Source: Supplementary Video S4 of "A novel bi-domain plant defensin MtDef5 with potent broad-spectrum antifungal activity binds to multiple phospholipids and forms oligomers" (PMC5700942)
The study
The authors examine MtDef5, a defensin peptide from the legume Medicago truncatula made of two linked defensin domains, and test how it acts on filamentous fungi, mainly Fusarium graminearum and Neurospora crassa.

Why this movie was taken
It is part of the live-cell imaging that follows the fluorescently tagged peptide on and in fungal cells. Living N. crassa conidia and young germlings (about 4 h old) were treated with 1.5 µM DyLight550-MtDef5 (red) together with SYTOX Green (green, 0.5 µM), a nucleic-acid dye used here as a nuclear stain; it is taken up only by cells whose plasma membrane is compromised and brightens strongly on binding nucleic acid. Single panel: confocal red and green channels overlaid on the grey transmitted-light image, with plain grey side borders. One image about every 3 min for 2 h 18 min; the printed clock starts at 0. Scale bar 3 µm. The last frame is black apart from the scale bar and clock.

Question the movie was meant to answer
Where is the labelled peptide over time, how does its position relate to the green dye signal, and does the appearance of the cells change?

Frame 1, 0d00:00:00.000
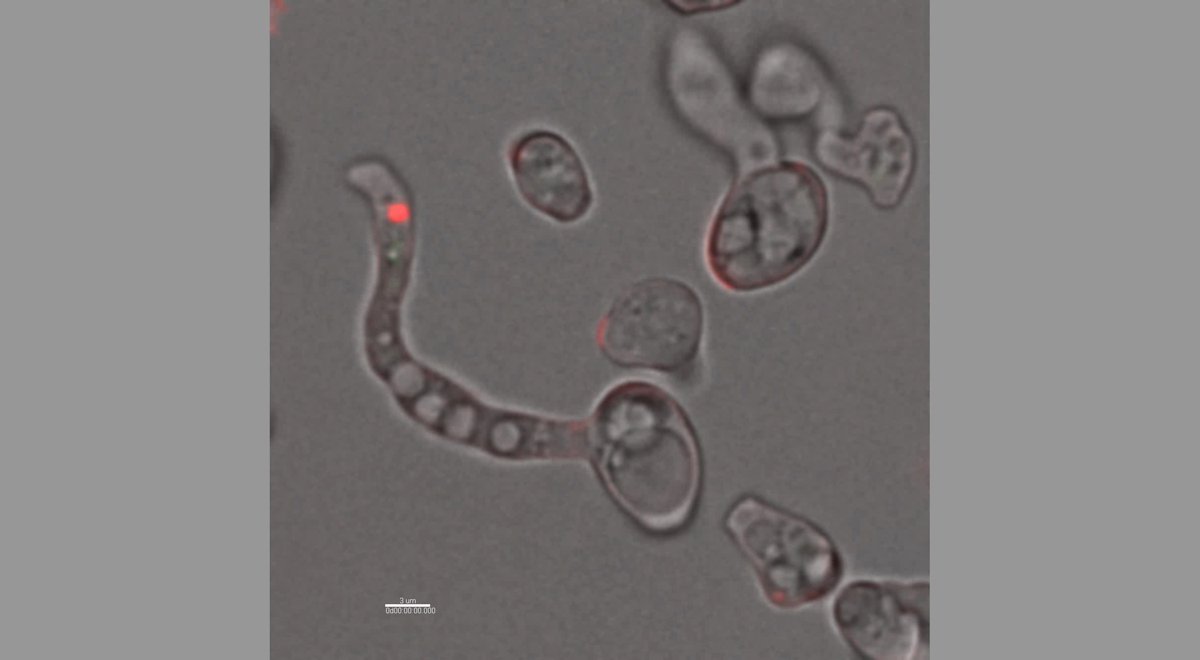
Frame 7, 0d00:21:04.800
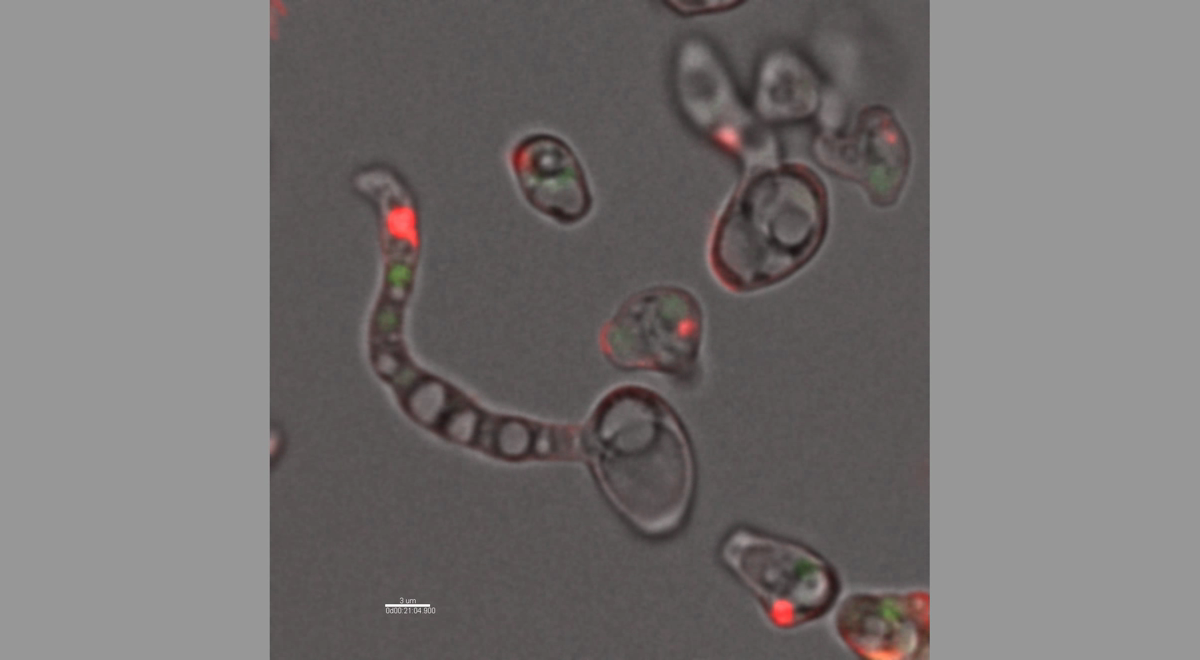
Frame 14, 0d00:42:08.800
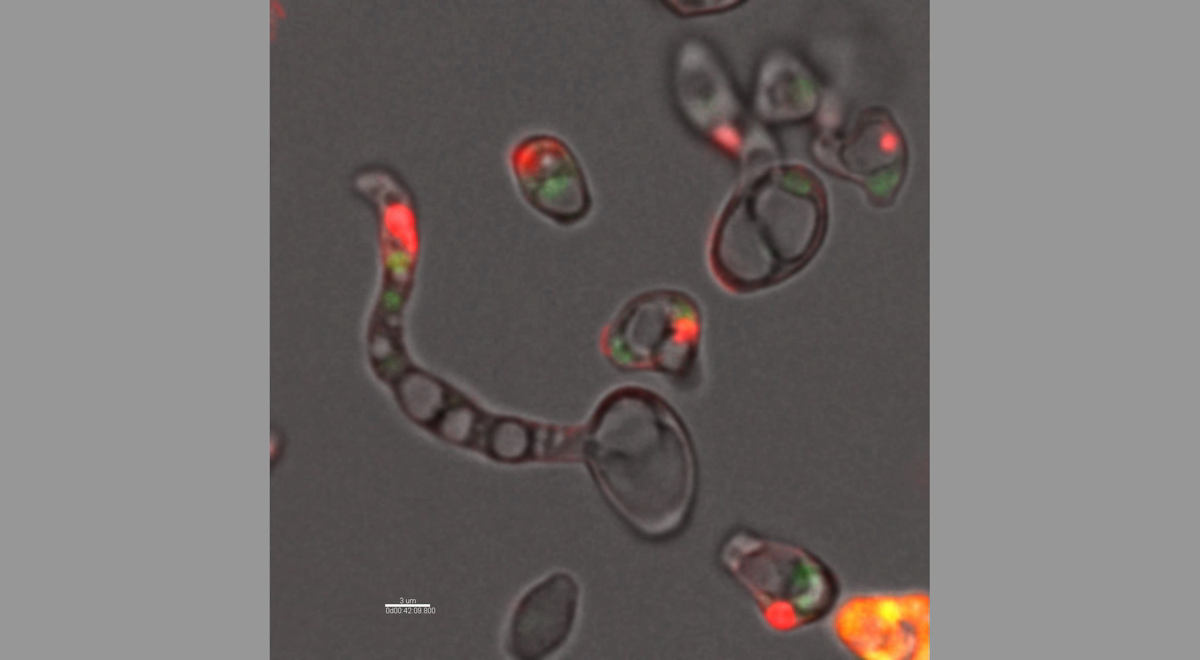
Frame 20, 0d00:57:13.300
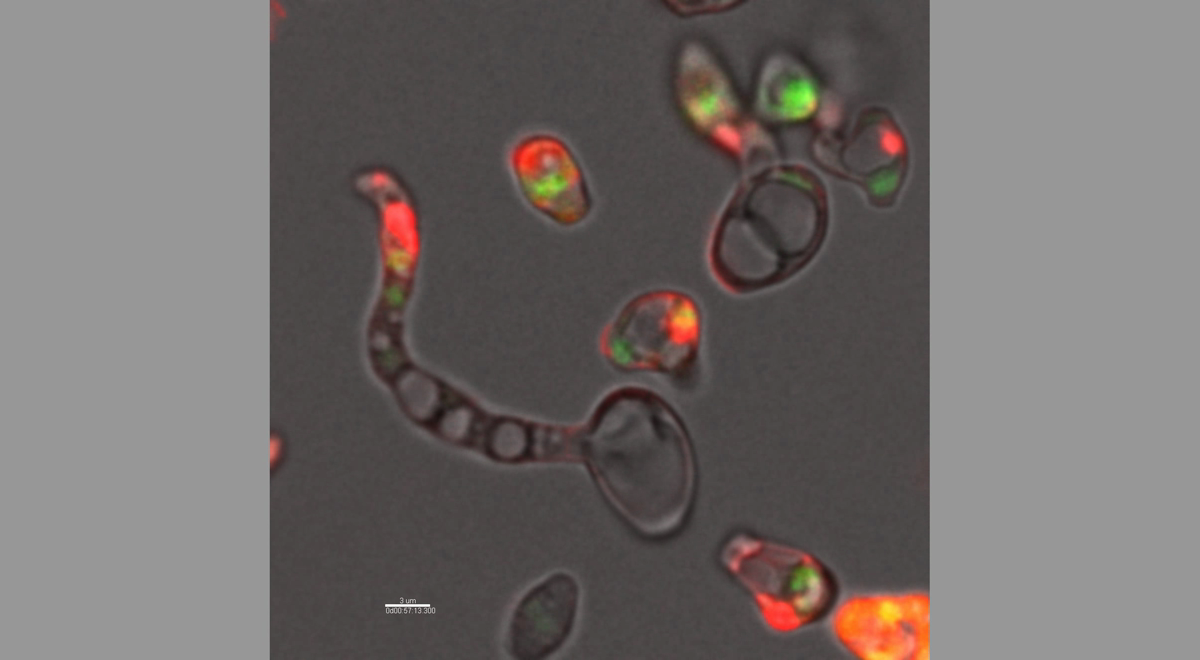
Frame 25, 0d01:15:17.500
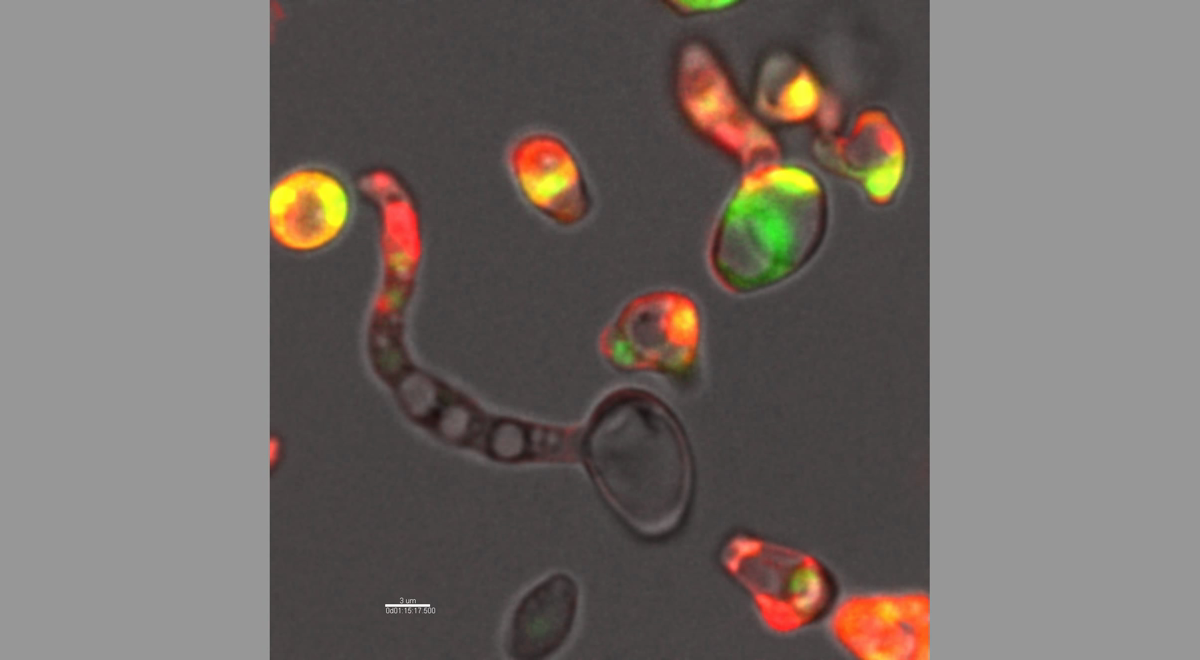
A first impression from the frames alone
The membrane fails at the opposite pole from the heaviest MtDef5 coat. Seen: from frame 1 the large conidium carries its strongest peptide along the rim far from the neck, for nearly an hour without general dye entry. The first SYTOX patch (about frames 10-20) and the flooding (frames 21-24) are at the neck end. The far rim keeps its coat while dye reaches it last. Known: a cationic peptide can bind wall as well as membrane. Inference: the coat may be a wall-bound, relatively inert pool, with lysis depending on a susceptible membrane domain such as a neck or outgrowth site, or on damage passed from the attached germling. Surface brightness would then predict the lesion site poorly.

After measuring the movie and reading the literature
Spore floods opposite its brightest peptide coat
One fungal spore coated on one side with an antifungal peptide first filled with peptide and dye from the other side, beside a germ tube that was already filling, but the movie cannot tell whether its membrane broke there or the flood came through the neck.

What cannot be settled comes first. No z-stack, wall label or test of continuity at the neck exists in this movie, so neither the site of membrane failure nor wall binding can be tested.

The reader's observation is correct. The large conidium wears peptide on the rim away from its neck, about five to eight times brighter than the rim near the neck, and the cap hardly changes for 57 minutes (48 to 62). Between 57 and 63 minutes the near side fills abruptly with peptide and dye while the cap sector stays as it was; dye reaches the far end later. The brightest early site and the flood maximum are 8.0 µm apart.

The reading that the membrane fails opposite the coat is unproved. The early SYTOX patch is about 45° from the neck and slides along the rim as the vacuoles swell, as a nucleus or pocket of cytoplasm would. In three of four other conidia first green likewise lies about 3 µm from the peptide spot. SYTOX tells us that a cell leaks, not where. Also, the attached germ tube carries its own peptide spot 2.5 µm from the neck. It outgrows the cap by 9-15 minutes, and the tube fills at 54-57 minutes, before the conidium.

I therefore favour spillover from the tube, but only at about 45%. The path profile went against it: at 63 minutes red falls to 47 in the neck and is 131-180 beyond it, with almost no green in the neck. A lodged vacuole and binding inside the conidium could explain this; so could a separate break. A neighbouring cell floods in the same interval, so the order may be chance.

How general is the mismatch? Early brightness misplaces the flood in 3 of 8 scorable compartments and places it correctly in 5 of 8. Early spot growth fits 6 of 10, but 0 of 2 in movie S2, where one germling floods with no spot and another's bright patch grows without being the main flood site. That test is partly circular. I dropped the broader rule.

The paper reports localized binding and 'one or more entry points', and Fig. 4B arrows both sites in the S2 germling without discussing the mismatch. Supplementary Fig. S3 shows this field at one late time. Wall protection against NaD1 is known in bulk. What remains is a small, measured exception to 'accumulates, then enters there', in three cells, with cause untested. Z-stacks with wall and membrane labels over many cells would decide it.

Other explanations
(a) The conidium's own membrane breaks on the neck side, away from the cap, as the first reader proposed (about 30%). For: abrupt onset, neck dip and higher signal beyond it; S2 germling opens a new focus beside its neck. Against: tube filled first; the early green patch is 45° off the neck and moves.
(b) Break anywhere, including above or below the plane, with signal visible only where cytoplasm and nuclei lie because vacuoles fill the far end (about 20%). For: green follows the gap between vacuoles and reaches the far end late. Against: does not explain the tube-first order.
(c) Focus, drift or display artefact (about 5%): drift under 2 px and the change exceeds fivefold in one step.
Whether the far cap is wall-bound or inert is untested under every account; the cap is only seen to change little.

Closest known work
Nearest is the source, PMC5700942 (opened): local accumulation then entry in N. crassa, more than one entry point, two arrows in Fig. 4B. Left as new: an early bright coat can be away from where flooding is first seen, measured in 3 cells. PMC7389181 (opened, passages): NaD1 binds wall polysaccharides and spheroplasts die at lower doses; bulk cytometry, no sites within a cell. PMC3968744 (opened, passages): in tumour cells NaD1 permeabilization occurs at blebs, where NaD1 also accumulates; different cells, no mismatch. PMC12108439 (opened, passages): a defensin-derived peptide first enters basal and apical F. graminearum cells; no coat comparison. PMC11637438 (opened, passages): labelled NCR13 variants on the surface and in foci in Botrytis; no coat-versus-lesion test.

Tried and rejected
First SYTOX spot as lesion site: not usable, it moves. My earlier rule that growing spots mark entry and static coats do not: narrowed after scoring all cells (6 of 10). Tube-to-conidium gradient: expected to fall through the neck, found a dip, so probability lowered from about 70% to 45%. Box-wise brightest pixel failed where neighbours intrude; polygons used in a check. Misplaced crops in a check redone; my fixed point for the long germling in a check missed its patch, already 157 at f1. Cells drifting in late, the already filled corner cell and the never-flooding spindle cell were not scored.

